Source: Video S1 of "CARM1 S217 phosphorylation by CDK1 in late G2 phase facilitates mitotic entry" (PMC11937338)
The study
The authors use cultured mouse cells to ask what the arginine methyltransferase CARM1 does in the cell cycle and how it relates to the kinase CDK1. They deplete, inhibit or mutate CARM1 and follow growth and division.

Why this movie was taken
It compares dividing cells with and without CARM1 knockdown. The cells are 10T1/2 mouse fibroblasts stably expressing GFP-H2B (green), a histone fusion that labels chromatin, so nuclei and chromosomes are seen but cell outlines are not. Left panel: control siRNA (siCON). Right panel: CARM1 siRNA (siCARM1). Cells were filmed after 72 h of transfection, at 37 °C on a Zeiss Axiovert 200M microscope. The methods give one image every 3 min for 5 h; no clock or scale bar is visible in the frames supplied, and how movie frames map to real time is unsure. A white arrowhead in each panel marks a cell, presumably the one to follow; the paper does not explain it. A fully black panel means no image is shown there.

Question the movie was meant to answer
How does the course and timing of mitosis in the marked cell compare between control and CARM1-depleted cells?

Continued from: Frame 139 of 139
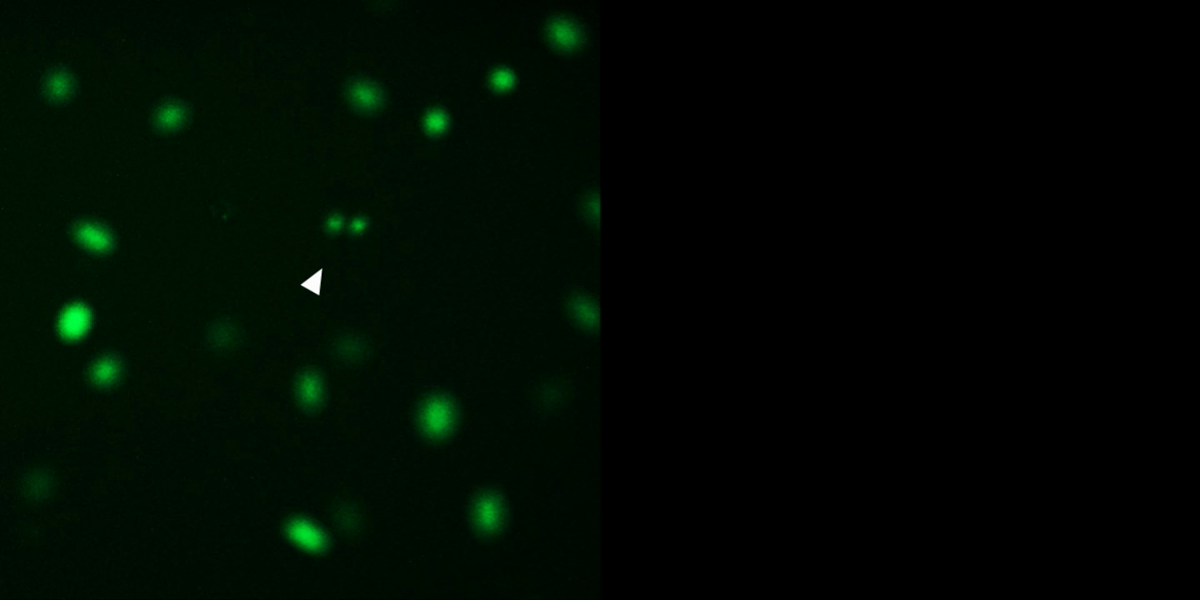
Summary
Mitosis runs on rising and falling CDK1-cyclin B activity: chromosomes condense, the envelope breaks down, kinetochores attach to the spindle, and APC/C then triggers sister separation and mitotic exit. GFP-H2B shows these steps as changes in chromatin shape. Times assume 3 min per new image, because each image is held for about six frames.

Both marked cells began with intact nuclei, at or before prophase. The CARM1-depleted cell reached prometaphase by frame 14, formed a loose bar, and held a tight plate by frame 56. It entered anaphase by frame 62, about 24 min after visible prometaphase onset. Its chromatin began to soften about 15 min later and was clearly swelling by 18 min, before its panel went black by frame 110. The control reached prometaphase by frame 32, about 9 min later, formed a tight plate by frame 56 and entered anaphase by frame 92, about 30 min after its own onset. Its sets dimmed from about 15 min after that, but loss of focus prevents timing its decondensation. An unmarked control cell also divided, entering anaphase at about frame 38.

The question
The movie answers this partly. Both cells follow the same course: prometaphase, plate, sister separation and probable telophase, with no lagging chromosome visible. Frames 14, 56, 62 and 104 show this for the depleted cell, and frames 32, 56, 92 and 139 for the control. Prometaphase to anaphase took about 24 min after depletion and 30 min in the control, each uncertain by about a step. A control cell in the paper's companion movie took about 24 to 27 min at the same cadence, so 24 min lies within control variation. If the panels start at a matched prophase stage, the depleted cell reached anaphase about 15 min sooner, suggesting faster mitosis, with most of the difference before prometaphase. That matching is unknown, and one pair cannot establish an effect. The movie gives no sign of overall delay or arrest. Mitotic exit cannot be compared closely.

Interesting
The two cells divide their time differently. The depleted cell took about 21 min to form a tight plate and split it within about 3 min (frames 56 to 62); the control took about 12 min and held its plate for about 18 (frames 56 to 92). Slow attachment followed by prompt or early checkpoint release could cause this, but spindle rotation could hide an earlier plate, so confidence is low to moderate. Three-dimensional imaging at shorter intervals, with kinetochore and Mad2 markers and CARM1 rescue, would separate them.

A faint, narrow strand joins the depleted cell's sister sets through most of anaphase (clearest at frames 83 to 101) and then fades. It may be a thin chromatin bridge. The strand is measurable, but its link to depletion is doubtful: the unmarked control also had signal between its sets until about 18 min into anaphase, and blur could hide a strand in the marked control. Staining for PICH and scoring bridges in many cells would test it.

The depleted cell's plate was about a fifth shorter than the control's (frame 56), but after separation the sister bars differed much less. Fewer chromosomes, a smaller spindle or tilt are possible. Confidence is low, with equal magnification assumed. Chromosome counts and tubulin-labelled spindles in many cells would test it.

Nuclei in the depleted field are more than twice as numerous (about 45 against 19 detected) and somewhat rounder (frame 1). Depletion might alter cell spreading or nuclear mechanics, but plating density, reporter brightness and focus could explain it. Equal seeding, repeated fields, actin and lamin staining, and catalytically inactive CARM1 rescue would test this.

